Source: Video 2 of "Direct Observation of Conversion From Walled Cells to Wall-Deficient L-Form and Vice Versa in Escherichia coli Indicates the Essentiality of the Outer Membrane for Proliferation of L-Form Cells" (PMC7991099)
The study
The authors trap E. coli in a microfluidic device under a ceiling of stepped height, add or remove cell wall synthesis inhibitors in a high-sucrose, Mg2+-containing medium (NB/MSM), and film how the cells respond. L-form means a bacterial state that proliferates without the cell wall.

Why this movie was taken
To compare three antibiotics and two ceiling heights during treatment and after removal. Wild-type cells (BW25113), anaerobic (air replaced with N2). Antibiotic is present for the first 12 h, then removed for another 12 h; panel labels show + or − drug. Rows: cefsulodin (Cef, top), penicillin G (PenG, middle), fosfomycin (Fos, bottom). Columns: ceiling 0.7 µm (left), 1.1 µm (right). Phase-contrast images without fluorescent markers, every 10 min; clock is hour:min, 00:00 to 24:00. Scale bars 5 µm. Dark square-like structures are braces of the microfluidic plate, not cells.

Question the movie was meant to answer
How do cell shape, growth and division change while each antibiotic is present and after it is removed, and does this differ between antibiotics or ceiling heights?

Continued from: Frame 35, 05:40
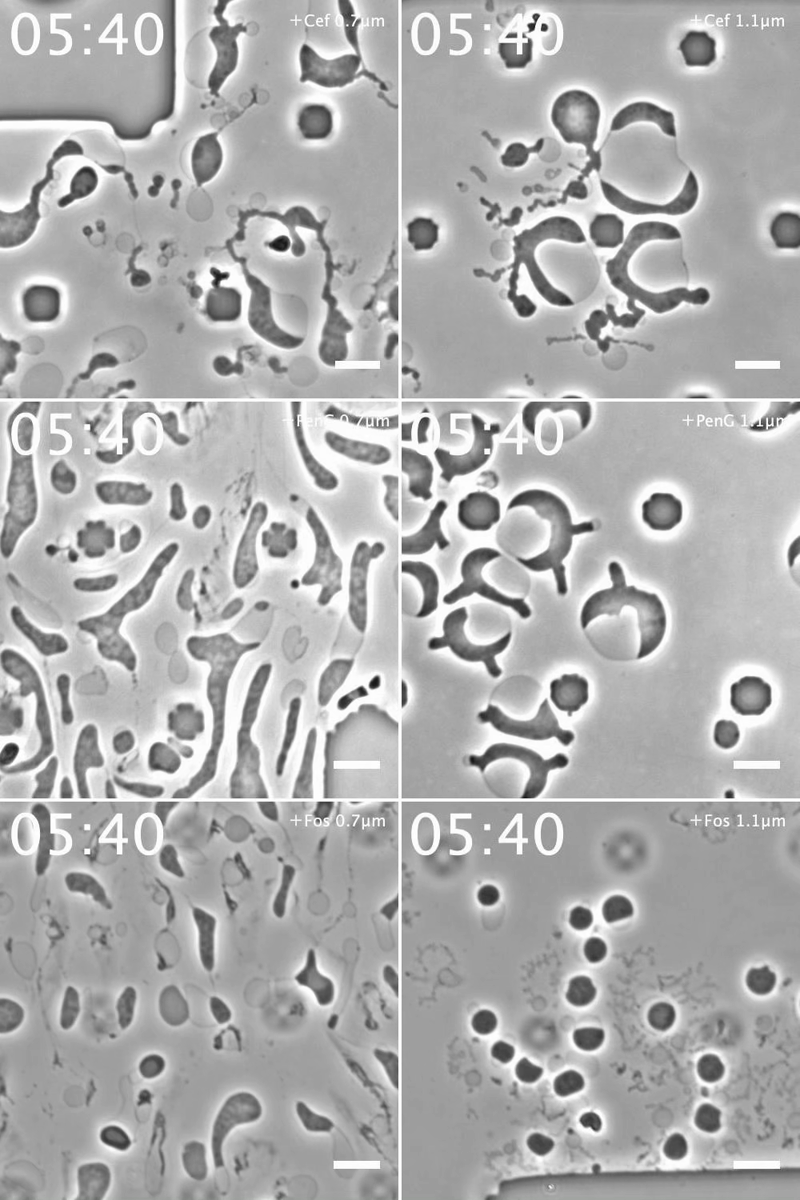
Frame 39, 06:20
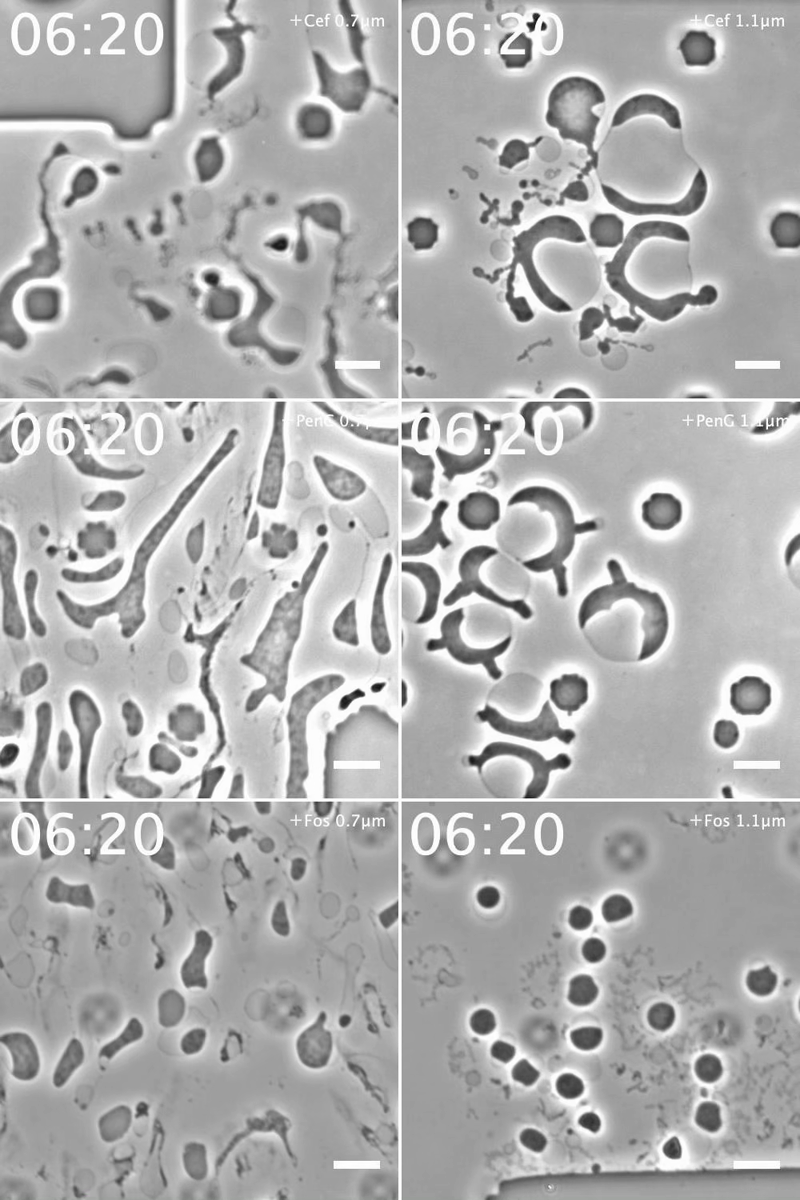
Penicillin G cells at 0.7 µm can either keep expanding or fail abruptly. One large T-shaped cell collapses into a dark, ragged thread between 05:40 and 05:50 and stays that way, so its membrane probably ruptured and cytoplasm escaped. A forked neighbour instead drives its limb steadily outward, from roughly 15 to 28 µm overall by 06:20. Its area rises by nearly half, so it is gaining material as well as being drawn out by confinement or flow. Another cell broadens while its trailing edge turns jagged. Paired dark bodies move apart around a pale sac, again suggesting that cytoplasm separates before outer membrane.

Fosfomycin at 0.7 µm also shows both outcomes: a hooked cell turns angular, then becomes a ragged remnant by 06:10, whereas a three-pointed cell rounds into a flask, as soft membrane under tension would.

The upper cefsulodin lobe at 1.1 µm keeps swelling and pales centrally, from dilution, a vacuole or optical thickness. Penicillin G cells at 1.1 µm still enlarge slowly around their pockets, while fosfomycin cells there change little, although one shrinks near the chamber edge.

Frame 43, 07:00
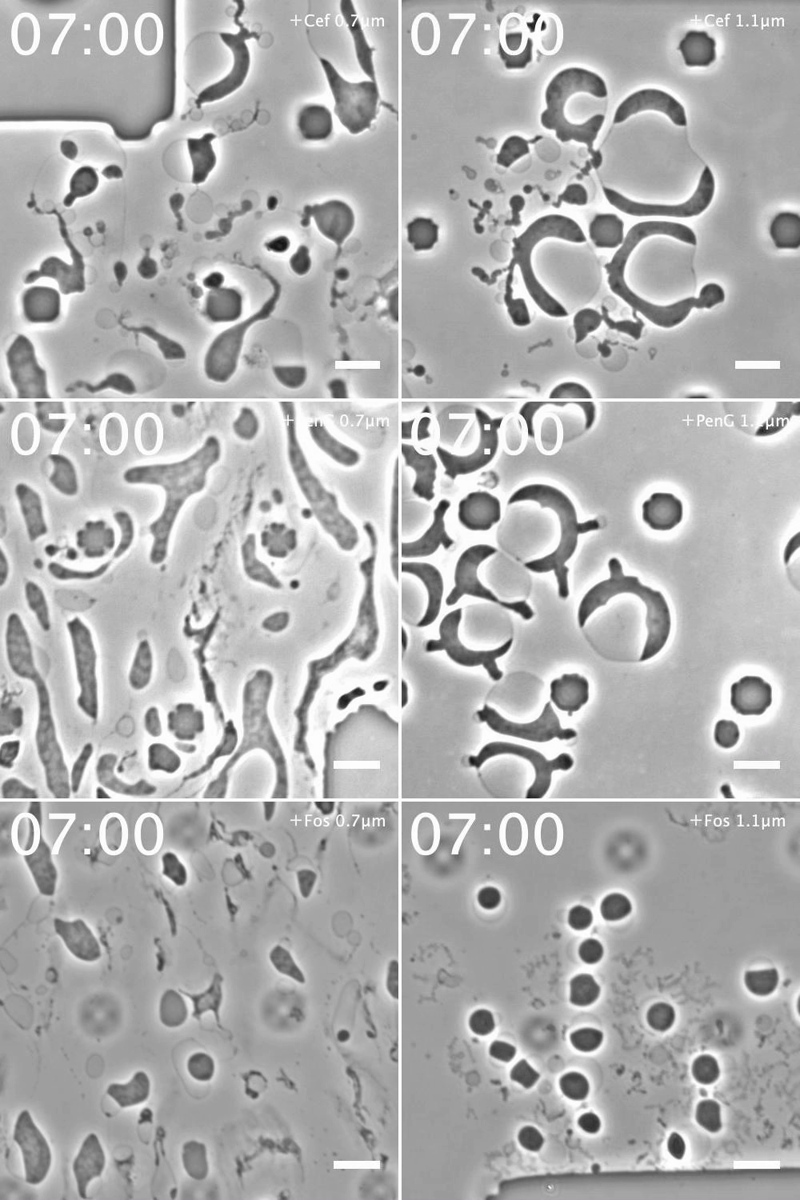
Penicillin G cells at 0.7 µm continue to divide by uneven scission, and braces can help. The forked cell with the long limb bends, thins where one arm joins, and by 06:50 lies apart from that arm; the parent then becomes short and broad. Its jagged neighbour wraps around a brace until, at 06:50, a small triangular piece sits against the brace beside a much larger body. Drag around the brace probably helped split the soft envelope. Near the chamber wall, a broad cell shrinks to a dark, ragged thread between 06:50 and 07:00, probably rupturing.

In the upper cefsulodin cell at 1.1 µm, the lobe's pale centre opens into a C-shaped pocket by 06:30, so the pallor was probably an early periplasmic pocket or vacuole rather than dilution. At 0.7 µm, the lemon-shaped cell regains a large pale sac, showing that pocket filling wasn't permanent.

One fosfomycin cell at 0.7 µm becomes a starlike, probably lysed remnant. At 1.1 µm, one notched fosfomycin cell becomes flat-topped, and penicillin G cells keep swelling slowly, their pockets now wider than the rim of cytoplasm.

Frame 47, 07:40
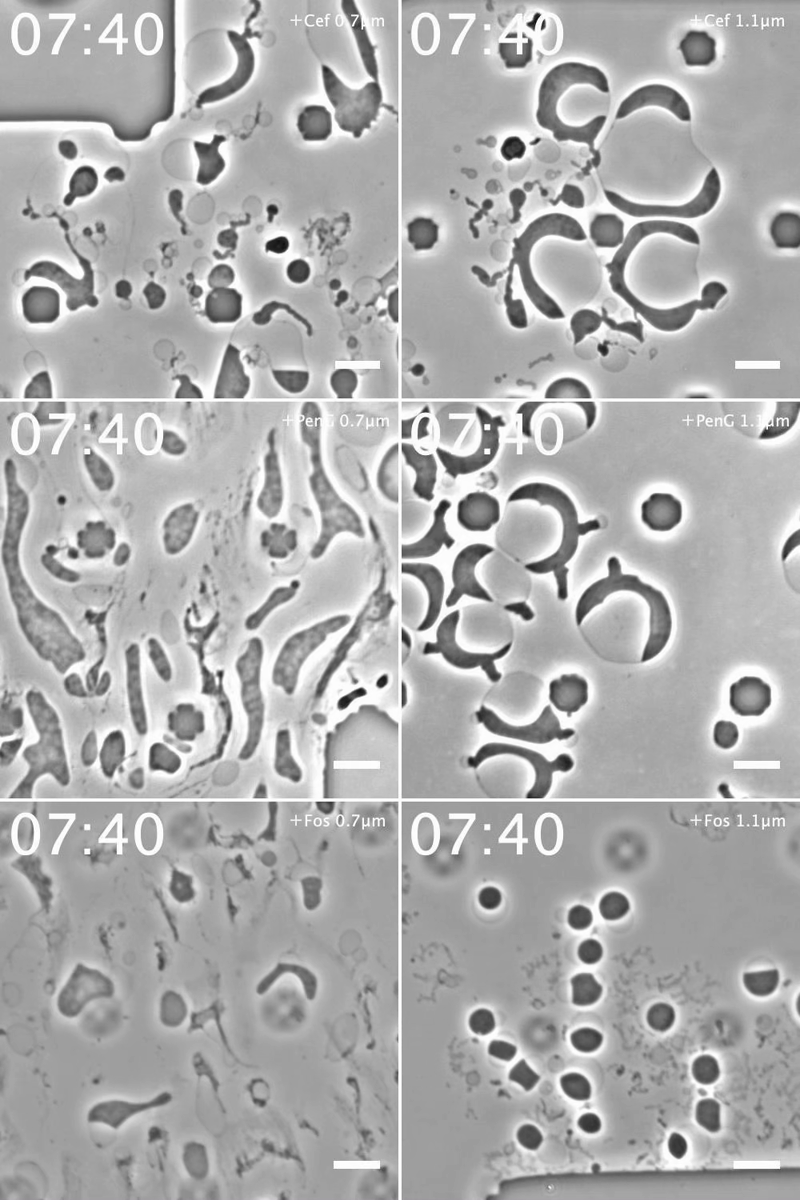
Penicillin G cells at 0.7 µm keep proliferating by scission while ruptured neighbours become new obstacles. One elongated cell collapses by 07:10 into a dark, ragged remnant that stays put; a small cell caps its end and splits into lobed pieces by 07:40, so debris can probably snag soft envelopes much as braces do. The thread left along the chamber wall by the cell that shrank at 07:00 turns mottled and never refills, which supports rupture. A forked cell draws out three limbs by 07:20, then shorter separate bodies occupy its place by 07:30, probably its fragments, though fast movement leaves lineage uncertain.

Cefsulodin cells at 0.7 µm follow similar paths: a flask-shaped cell appears to lose its neck by 07:10, while a bulb becomes granular debris by 07:20. At 1.1 µm, the upper C-shaped cell enlarges, but a small sac-bearing cell condenses, perhaps through water loss or death.

Fosfomycin cells at 0.7 µm still grow: one lengthens from roughly 5 to 9 µm into a tadpole and another bends beside a brace. Fosfomycin and penicillin G cells at 1.1 µm hardly change, so the slow growth of the penicillin G cells is levelling off.

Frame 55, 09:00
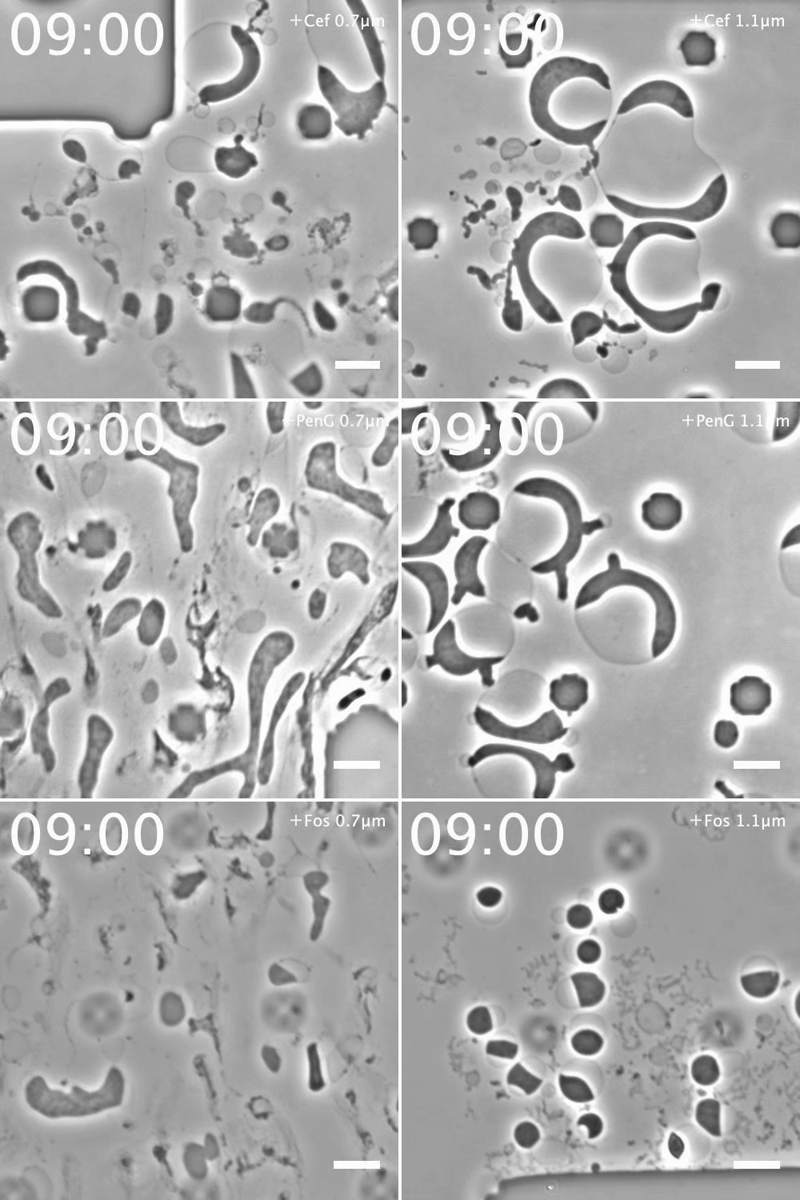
Fosfomycin cells at 0.7 µm are now clearly proliferating by scission. A V-shaped cell draped over a brace splits between 07:50 and 08:10 and leaves a piece on either side, so bending and drag probably severed its soft envelope. The tadpole, away from any brace, has also lost its tail as a separate small body by 07:50, so an obstacle isn't required. Another cell grows from roughly 6 to 11 µm as it reshapes into a broad crescent, doubling its area in about 80 minutes.

At 1.1 µm the fosfomycin lull ends: one round cell is a pale ghost by 07:50, while others open pockets or turn notched as their cytoplasm retracts, probably because periplasm expands.

The condensed cefsulodin body at 1.1 µm persists through 08:40, then becomes a ghost by 08:50, so its condensation preceded death. A dark cell at 0.7 µm follows the same course, while a neighbour elongates around its brace.

In penicillin G at 1.1 µm, one crescent loses its cytoplasmic link to an arm by 07:50, stranding that fragment across the pale sac, and another cell is granular debris by 09:00. At 0.7 µm, cells still stretch around braces and some rupture.

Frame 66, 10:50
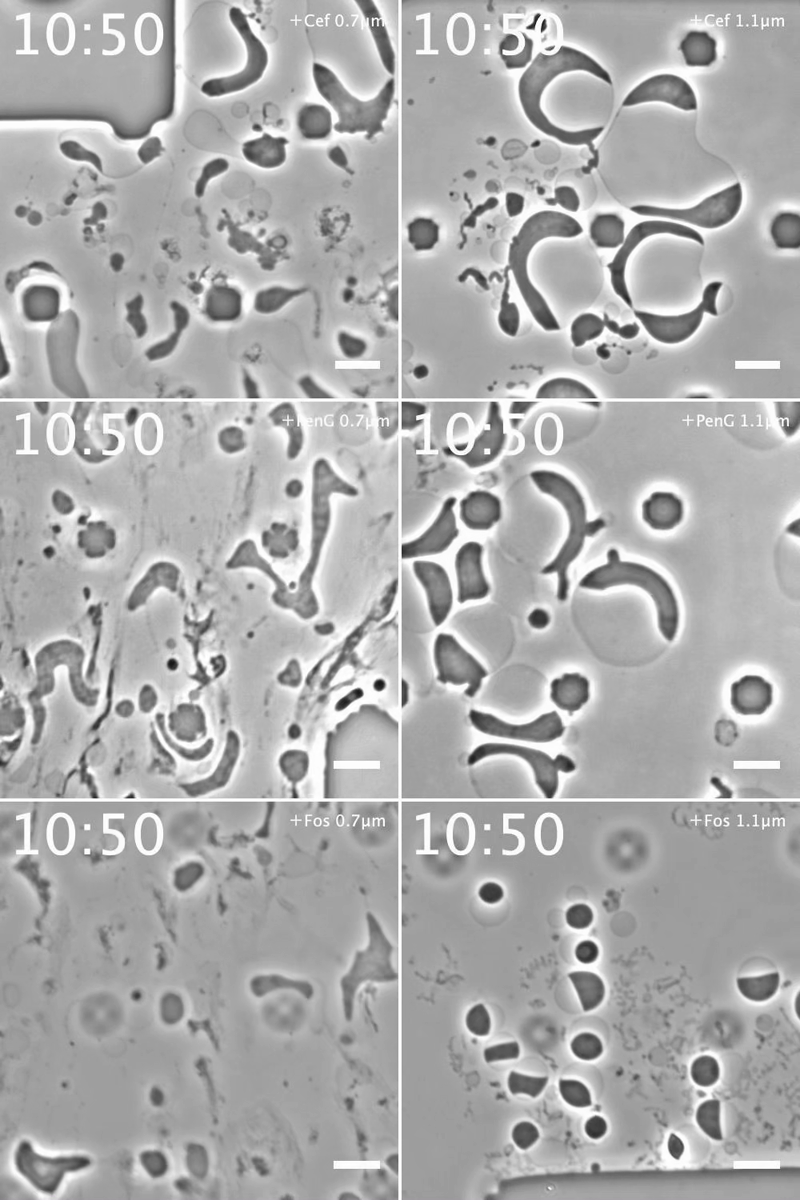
Scission continues at 0.7 µm, but not every split here looks like healthy proliferation. The broad fosfomycin crescent lengthens from about 11 to 16 µm by 09:40. It then stops gaining area, turns darker and jagged with a thin neck by 10:00, and parts by 10:10 where it was drawn thinnest. The smaller, dark piece rounds up without growing through 10:50, so this may be a collapsing cell torn apart. A pocketed neighbour instead becomes a dog-bone shape over its brace.

In penicillin G, a forked cell at a brace has beaded arms at 10:00; shorter bodies and beads replace it by 10:10, probably its fragments. Cefsulodin's brace-wrapped cell lengthens until 10:30, but by 10:40 a broad, pale body lies there, probably a leaking ghost.

At 1.1 µm, cefsulodin's lower-right horseshoe thickens below and, by 10:50, thins to near-parting from its upper arm. Penicillin G's stranded fragment rounds up by 10:30, suggesting its shape-holding wall or sac failed, and a small round cell beside a brace is a ghost by 10:00. One fosfomycin cell lyses between 10:10 and 10:20, while a notched one turns round, through pocket closure or rotation.

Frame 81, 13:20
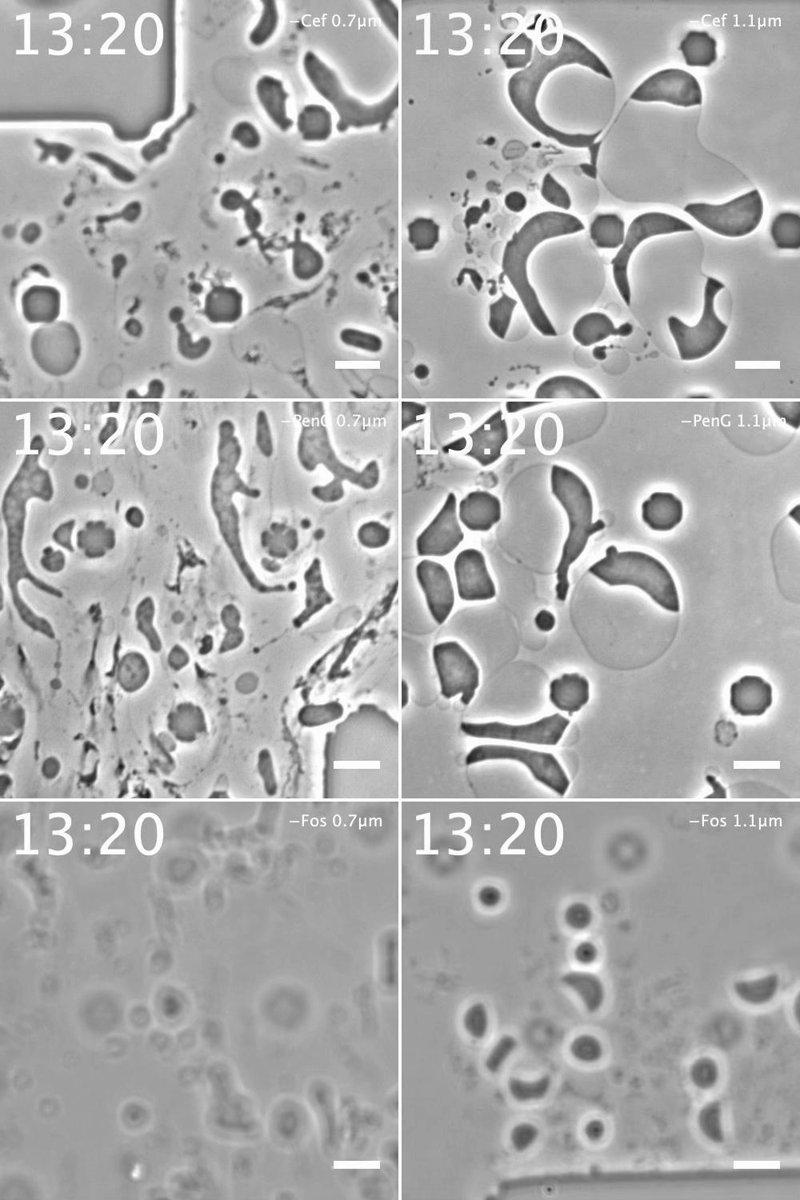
Removing the drugs doesn't immediately restore rods: 80 minutes after the 12:00 washout, most readable cells still behave as soft-enveloped. β-Lactams bind their targets covalently, so fresh enzymes and a new continuous mesh are probably needed first. Penicillin G cells at 0.7 µm remain branched, and between 13:00 and 13:20 one appears to shed an angular piece beyond its thin, beaded tail, so scission outlasts treatment. One small cefsulodin cell at 0.7 µm becomes a smooth, roughly 5 µm capsule, possibly early wall rebuilding, though confinement could do this.

At 1.1 µm, cefsulodin's lower-right horseshoe has split by 11:10 into two cytoplasmic bodies around one pale sac, and a neighbouring crescent contracts into a compact cap. Penicillin G crescents also shorten and thicken, perhaps as old wall loses its hold; an isolated one keeps the same area, so cytoplasm is being redistributed. This began before washout.

Two fosfomycin cells at 1.1 µm lyse together between 12:10 and 12:20, leaving pale sacs or debris where they sat. Coming just as the medium changed, this may reflect an osmotic or mechanical shock. At 0.7 µm, fosfomycin cells are still irregular at 12:30, after which defocus hides them.

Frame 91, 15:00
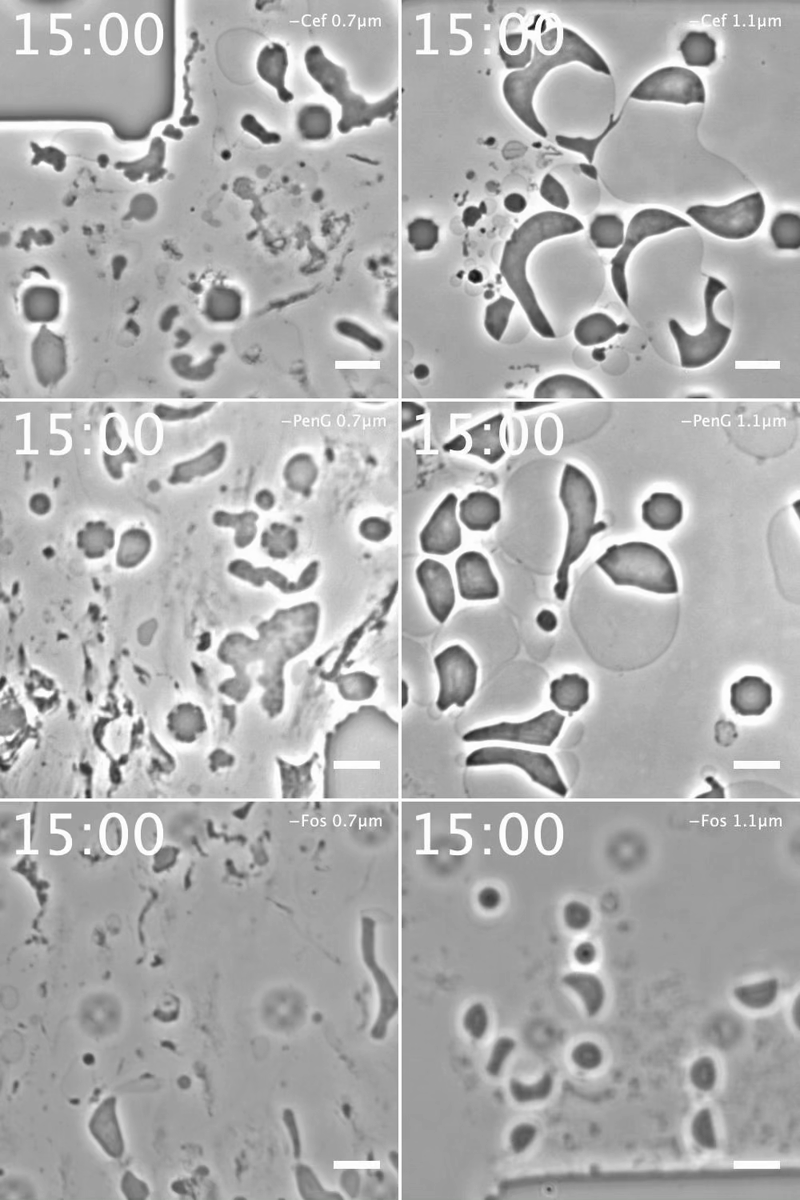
Three hours after washout, the cells grow but still don't restore orderly rod division. In penicillin G at 0.7 µm, a broad, lobed cell advances along the chamber wall; pieces lie beyond its tip by 14:10 and form distinct bodies by 14:30, so uneven scission probably continues without effective wall guidance. The angular piece shed at 13:20 darkens, then becomes a ragged star by 14:10, so a fragment made by scission isn't necessarily viable.

Clearer focus shows irregular fosfomycin cells at 0.7 µm, one lengthening from roughly 7 to 13 µm. Among cefsulodin cells there, a lobed chain turns to granular debris between 14:30 and 14:50, and a thin cell along the chamber wall becomes a string of beads. The capsule lengthens from about 4.6 to 5.8 µm without widening: compatible with wall repair, but not proof.

At 1.1 µm, one penicillin G crescent fills into a thick cap as cytoplasm bulges into its sac. The upper cefsulodin C-shaped cell appears to lose its lower limb as a separate fragment. One small round fosfomycin cell becomes a pale remnant between 13:40 and 13:50, so it probably lysed in place.

